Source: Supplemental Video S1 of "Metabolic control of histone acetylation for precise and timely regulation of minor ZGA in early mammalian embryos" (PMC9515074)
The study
The authors profile metabolites in mouse pre-implantation embryos, test what NAD+ supply does in early development and in histone acetylation, and then try the NAD+ precursor NMN on human embryos.

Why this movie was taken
It accompanies the human part of the study. Donated human oocytes, matured in vitro from the immature stage, were fertilised by sperm injection (ICSI). Zygotes with two pronuclei were cultured in G1 medium with 10 µM NMN, then in G2 medium without NMN, at 37 °C, 6% CO2 and 5% O2. The caption does not name the treatment; the text cites the movie with the NMN-treated embryos, so this is most likely one of them. One embryo is shown in a single greyscale view, with no fluorescent marker described. There is no untreated control panel in the frames shown. Frame interval, total duration and scale are not given, and no clock or scale bar is visible in those frames.

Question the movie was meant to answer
How does a human embryo given NMN from the zygote stage develop in culture, and does its development look normal or abnormal?

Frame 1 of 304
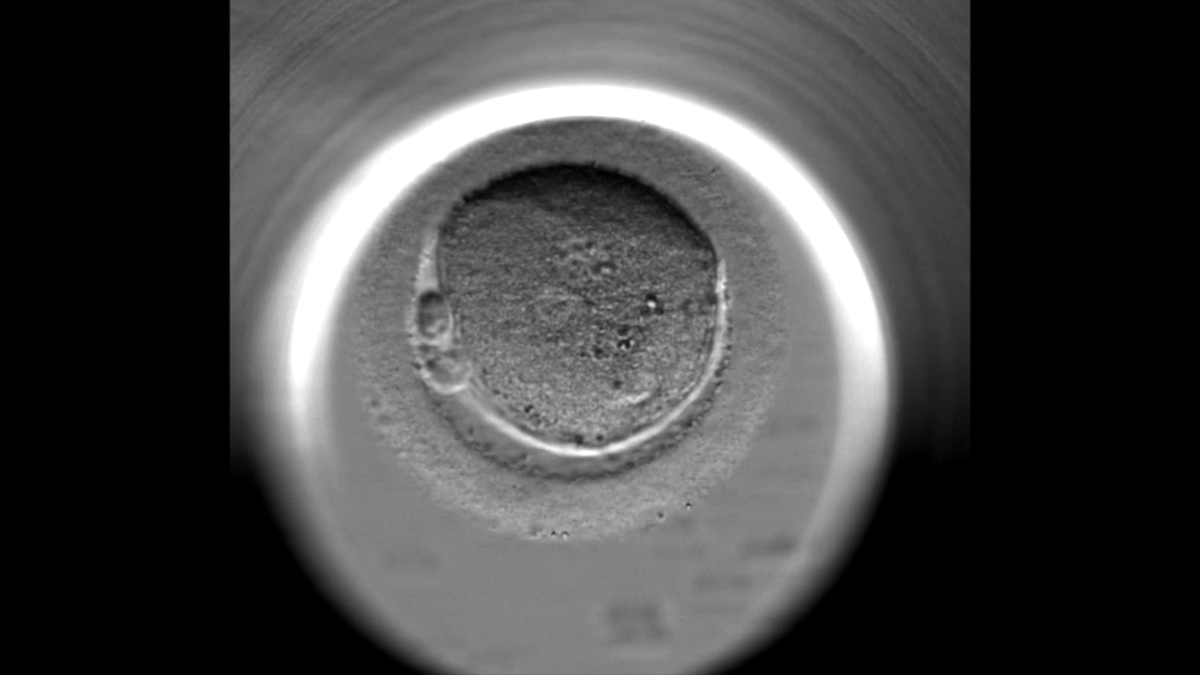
The embryo is still a single cell, a human zygote with no cleavage furrow, filling most of the space inside its thick zona pellucida, the glycoprotein shell that holds the blastomeres together until hatching. Two small bodies lie side by side in the perivitelline space. They are probably the first and second polar bodies, which would mean the sperm triggered completion of meiosis, though one could be a fragment. The granular cytoplasm holds the maternal mitochondria, mRNAs and proteins that must power the first divisions. Near the cell centre, a cluster of small round bodies inside a paler patch is probably a pronucleus with its nucleolar precursor bodies. A fainter rounded outline beside it may be the second pronucleus, but I would not call it with certainty. The few coarse bodies further to one side are probably cytoplasmic inclusions or small vacuoles.

In human embryos generally, the pronuclei replicate their DNA, break down and enter the first mitosis. Cleavage follows without growth, the major wave of genome activation comes around the 4- to 8-cell stage, and then compaction and blastocyst formation. NMN is converted to NAD+, which serves redox metabolism and is consumed by sirtuin deacetylases, so its supply could affect both energy and histone acetylation. The test is whether this probably NMN-treated embryo, from an in vitro-matured oocyte, cleaves evenly and reaches blastocyst. Without a control, it can show compatibility with development, not benefit.

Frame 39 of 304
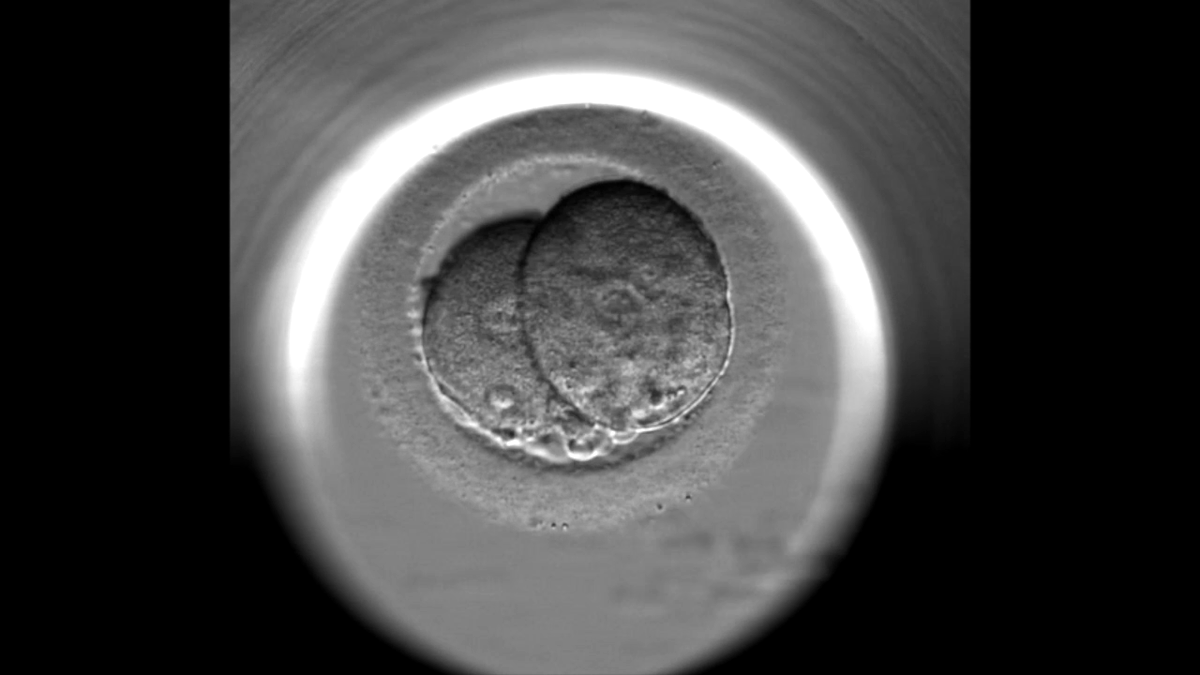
The zygote has completed its first mitosis and is now a two-cell embryo in interphase. The pronuclear outline and its nucleolar precursor bodies drifted toward the cell centre and then vanished by frame 14, at pronuclear breakdown, while the coarser inclusions persisted. The cell stayed round and smooth through mitosis, as expected when the cortex stiffens, and an actomyosin ring presumably split it between frames 21 and 22.

The division was unequal. Just after the split the two cells lay side by side, and the smaller showed only about 60% of its sister's outline area. The next frames brought violent blebbing along the cleft, and the small anucleate blebs left behind now line one edge, consistent with mild cytoplasmic fragmentation, common in human embryos. Each blastomere later shows a faint rounded outline with small bodies in it, probably one re-formed nucleus per cell, which would argue against multinucleation. The polar bodies are no longer identifiable and may lie among the fragments. Apart from the uneven split, development looks broadly normal so far.

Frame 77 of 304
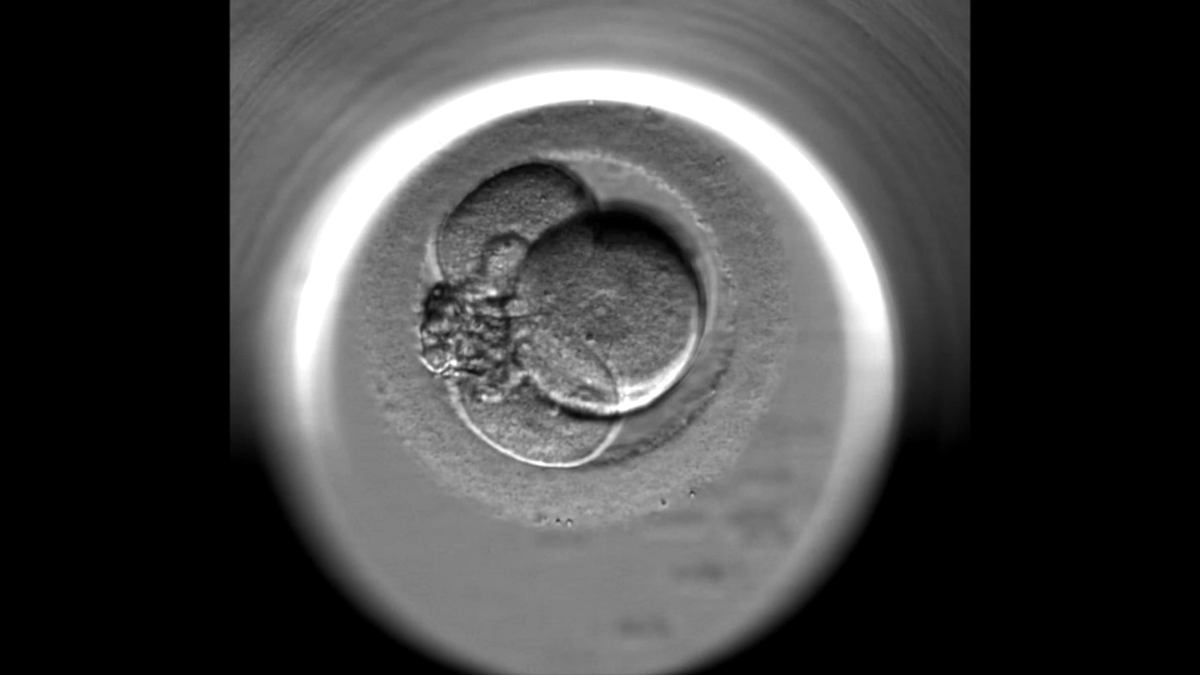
The embryo has completed its second round of cleavage and is now a four-cell embryo resting in interphase. Its two nuclear outlines faded, consistent with entry into mitosis. The larger blastomere then divided first, giving three cells at frame 56, and the smaller followed within about two frames, so the round was nearly synchronous.

Four separate outlines were clear just after the divisions. The cells then settled: one daughter of the larger blastomere rounded up in front of the others, and its sister now lies almost hidden behind it, as in the overlapping, roughly tetrahedral packing common at four cells. The arrangement has barely changed since.

Fragmentation has increased from mild to perhaps moderate: anucleate blebs, which first gathered at the cleavage cleft, now form a compact mass on one side. One daughter of the smaller blastomere was covered in blebs as it divided and then became smooth again, so unstable cortex during division probably supplies some of the fragments, costing blastomeres cytoplasm. Human embryos often tolerate this. Development continues but looks less regular, and without a control NMN cannot be blamed or credited.

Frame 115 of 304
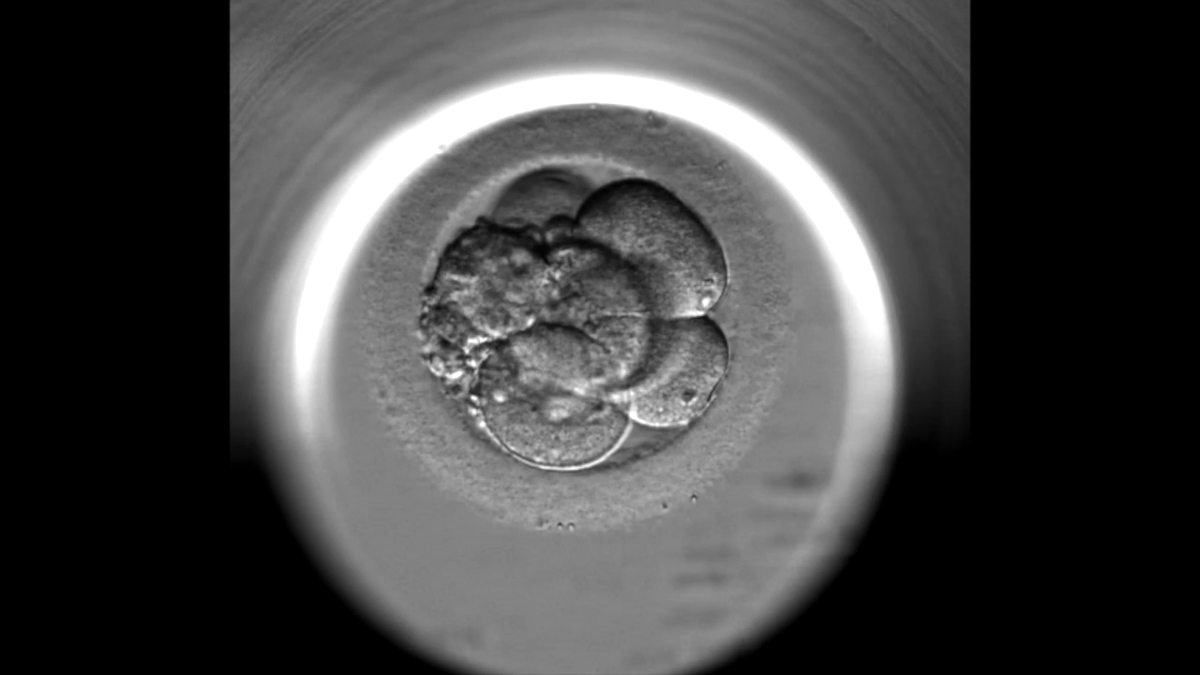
The embryo has gone through most of its third round of cleavage, from four blastomeres to about seven, after a long interphase in which the cells barely changed. The large near blastomere furrowed at frame 98 and split into two, which uncovered the fourth cell lying behind it. That deeper cell divided next, around frames 104 to 107, so two ordinary divisions account for the new outlines and there is no need for a three-way split.

The blastomere beside the fragments divided at about frame 112, into a smooth cell that slipped deeper and a rough, lobed partner. The rough one is probably a daughter with a blebbing cortex, its outline mixed with fragments. The lowest blastomere has not yet divided.

The order follows ancestry: both daughters of the larger two-cell blastomere divided before either daughter of the smaller one. Cleavage is therefore asynchronous but orderly, and fragmentation is still conspicuous.

The distinct borders show no compaction. Human embryos near this stage usually activate their genome, so further progress should increasingly depend on embryonic transcription, which this movie cannot show directly.

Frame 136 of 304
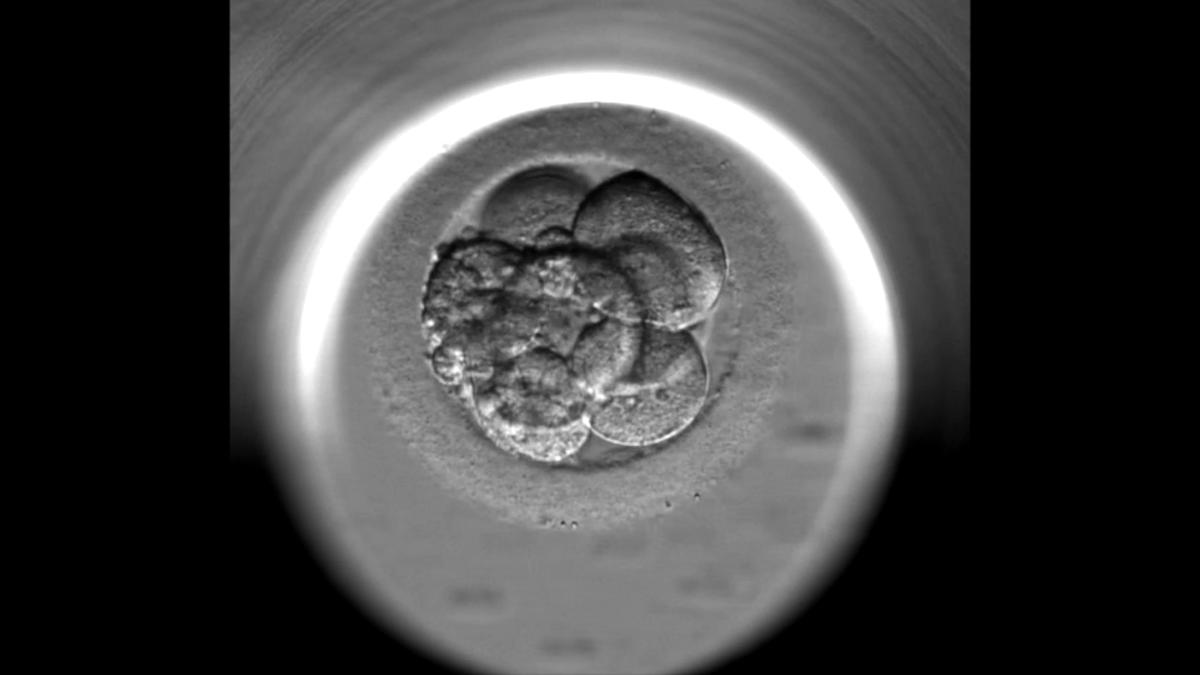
The embryo finishes its third round of cleavage early in this interval and then rests at about eight blastomeres, in a quiet phase that probably represents interphase. The lowest blastomere, the last of the four, divided between frames 115 and about 120. Its smooth outline broke up into a lobed, blebbing mass, then resolved into a smaller smooth cell and a mottled, rounded partner lying across it. The partner is probably the other daughter, although a large fragment cannot be excluded, so the eighth cell is likely and not certain.

Blebbing has again accompanied division in the descendants of the smaller two-cell blastomere. The rough mass beside the cells stays after the movement stops, so its texture is lasting: fragments, with at least one blastomere probably under or among them. The smooth cells remain intact, and one keeps its small vacuole-like inclusion.

Cell borders remain distinct, so E-cadherin adhesion and cortical tension have not yet drawn the embryo into a compact morula. A pause here is common in human embryos and does not establish arrest.

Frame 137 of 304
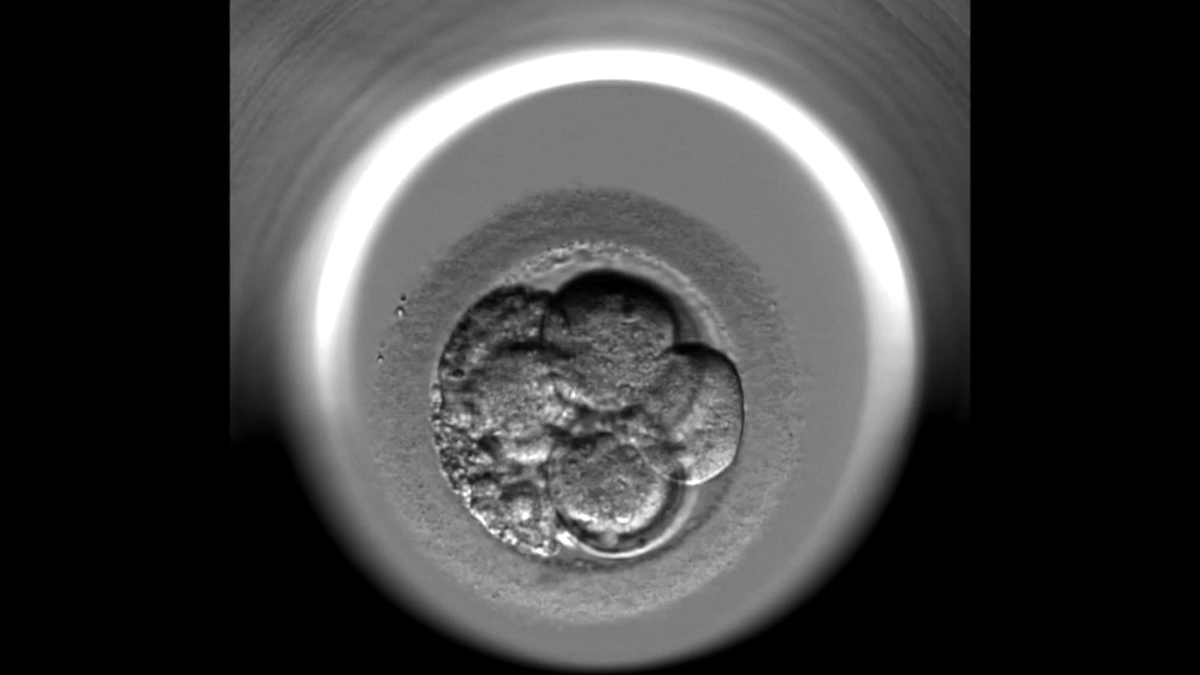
The embryo has not taken a visible developmental step here. It was probably moved from G1 with NMN into G2 without it: between consecutive frames the embryo shifts within the well and takes up a new orientation, and the marks on the well floor vanish, as they would in a fresh dish. No simple turn of the earlier view matches the new one, so the embryo probably rolled in three dimensions. Cells cannot be matched across this break and the real time gap is unknown, so new outlines should not be read as divisions.

If this is the switch, the embryo loses external NMN and must maintain NAD+ from existing pools and its own synthesis. G2 is formulated for later cleavage and blastocyst stages, when glucose use increases.

The new view shows four smooth, rounded outlines, one of them largely behind another, with one or more further cells probably overlapping the rough material. That material forms a broad crescent beneath the zona, supporting persistent, substantial fragmentation, although it may conceal blastomeres. The earlier count of about eight is neither confirmed nor excluded. Distinct cell borders still show no compaction.

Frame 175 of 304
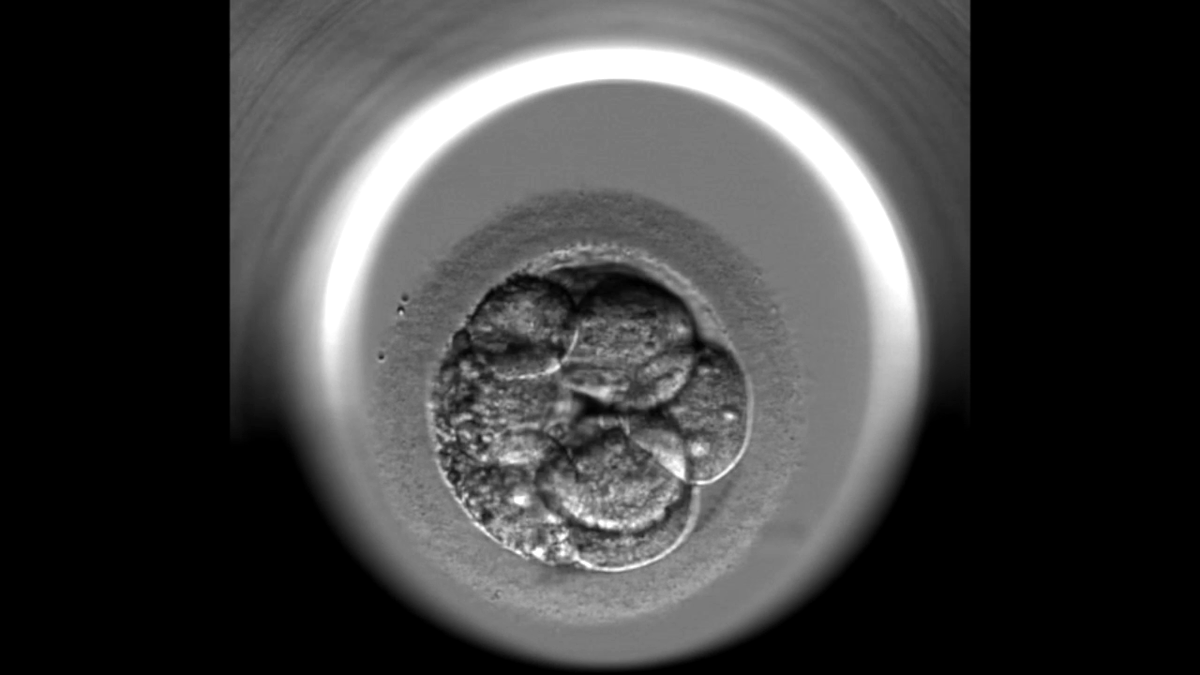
The embryo is cleaving again after a long interphase-like pause, so it did not arrest at the probable switch to NMN-free G2. For most of the interval the blastomeres held their positions, and a large one beside the fragments gained a clear, smooth border. The rough crescent was therefore partly hiding an intact blastomere, not just debris.

Between frames 169 and 170 that cell's smooth edge disappeared and a smaller rounded cell appeared next to it under the zona, probably one of its daughters. Neighbouring cells shifted at the same time, and extra outlines overlap the cell opposite the lowest one. These could be further daughters or cells moving into focus. With about eight cells before the pause, this begins the fourth round of cleavage and makes nine or more likely, although fewer can be outlined separately in this view.

Fragments persist, and the borders stay distinct around a central gap, so compaction has not begun. Continued division probably now depends partly on embryonic transcription, but a single embryo cannot show whether NMN helped.

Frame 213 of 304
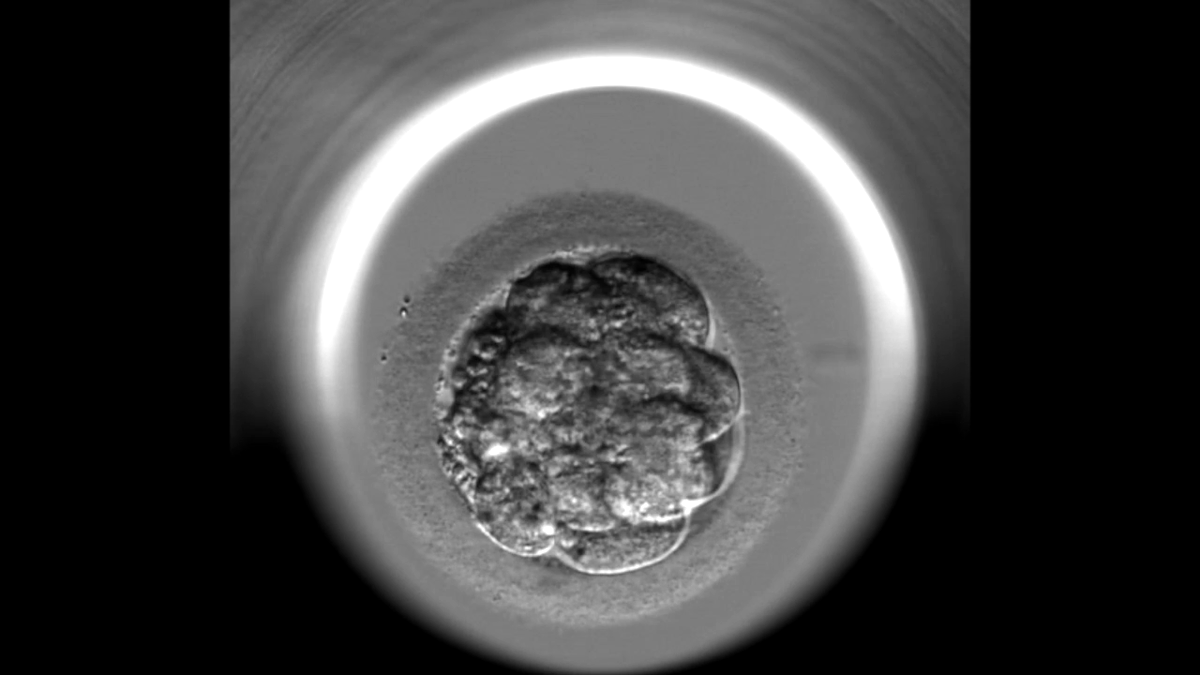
The embryo has moved from cleavage into early, still incomplete compaction, with roughly ten or more blastomeres. Early on, the large cells gave way to smaller ones. The cells then drew together: the central gap closed, their borders blurred, and the mass pulled away from the zona beside the lowest cell.

That tightening partly reversed. Distinct rounded cells reappeared, and one bulged back into the space beneath the zona, before the inner borders blurred again. Mitotic rounding probably loosened the contacts briefly, as dividing cells can do during compaction, though a shift in the cells could contribute. In mouse and human embryos, cortical actomyosin tension, with E-cadherin holding the contacts, drives this flattening; here that is inferred.

A smooth cell now stands where the rough crescent lay, so the crescent hid another blastomere. Remaining fragments lie mostly along the edge, apparently left outside the adhering mass. Outer cells still bulge, so this is not yet a smooth morula, but development has continued despite fragmentation and the probable end of NMN exposure.

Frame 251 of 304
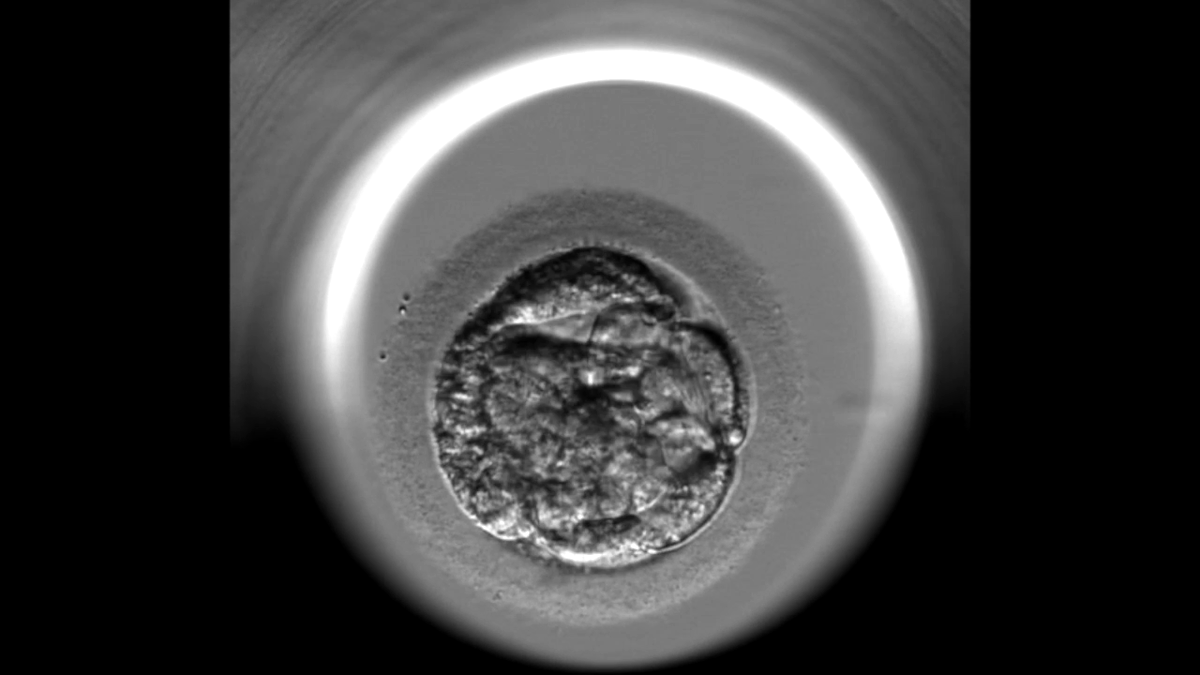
The embryo has completed most of its compaction and is probably starting to cavitate, moving from morula to early blastocyst. First, the central blastomeres merged into one broad mass with hardly visible borders, and this time the tightening held. A few rounded cells stayed outside it, one breaking into smaller bodies by division or blebbing, so compaction was partial.

Then, in the last third of the interval, clear pockets opened within the mass and beneath the upper cells, while outer cells flattened and the embryo filled much of the space inside the zona. Some excluded cells may have joined this outer layer. In mammalian embryos generally, outer cells seal with tight junctions and pump sodium inward, water follows, and small lumens merge; here that is inferred. Some pockets could instead be vacuoles or gaps between loosened cells.

No single blastocoel or distinct inner cell mass is visible yet. Progress has continued after the probable end of NMN exposure, despite fragmentation.

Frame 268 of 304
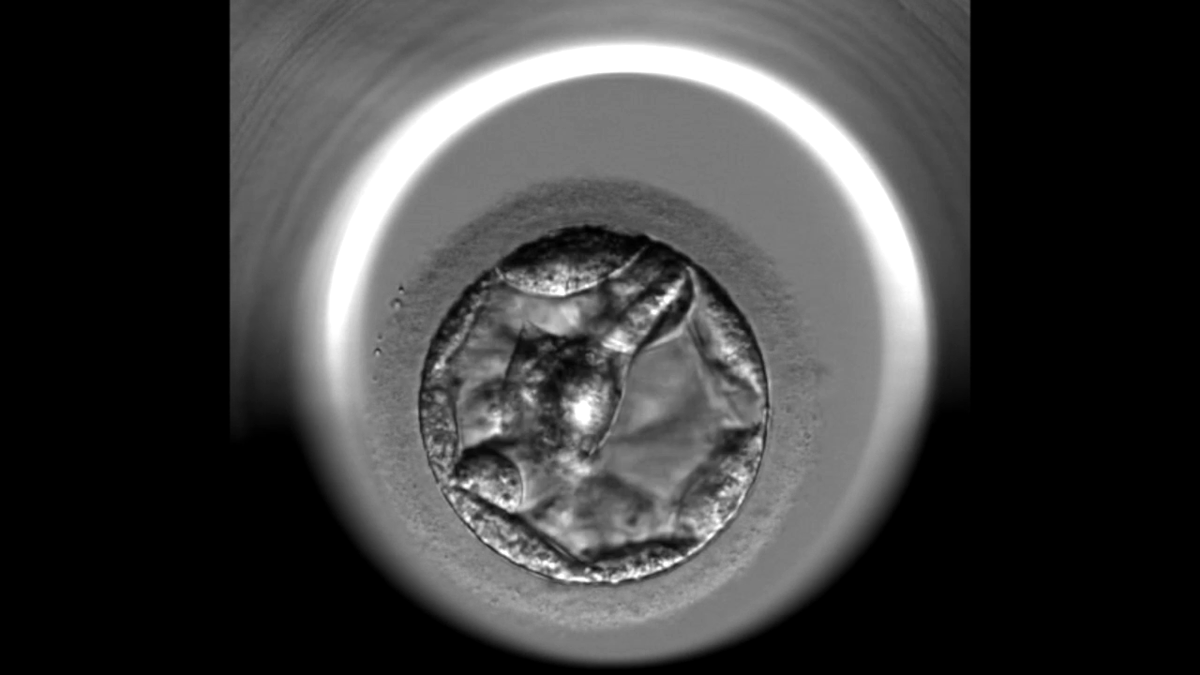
The embryo has become a blastocyst: fluid pockets have expanded into a broad blastocoel around a central cluster of cells. Clear spaces opened first on the side with the excluded bulging cell, then along the neighbouring wall. Thin partitions between them disappeared, so the earlier pockets were mostly true lumens rather than vacuoles. The bulging cell was drawn into the outer layer early on, and the gaps beneath the zona closed.

Outer cells have flattened into a continuous-looking rim, the presumptive trophectoderm. Its sodium pumping and tight junctions probably drive and hold the filling. The embryo is about a tenth wider and the zona slightly thinner, consistent with rising cavity pressure.

The central cluster, tethered to the rim by a thick cellular strand, is probably the forming inner cell mass, but its lineage and quality cannot be judged. A rounded cell beside the rim remains unassigned. Blastocyst formation shows that earlier fragmentation and uneven cleavage were tolerated, not that NMN caused this success.

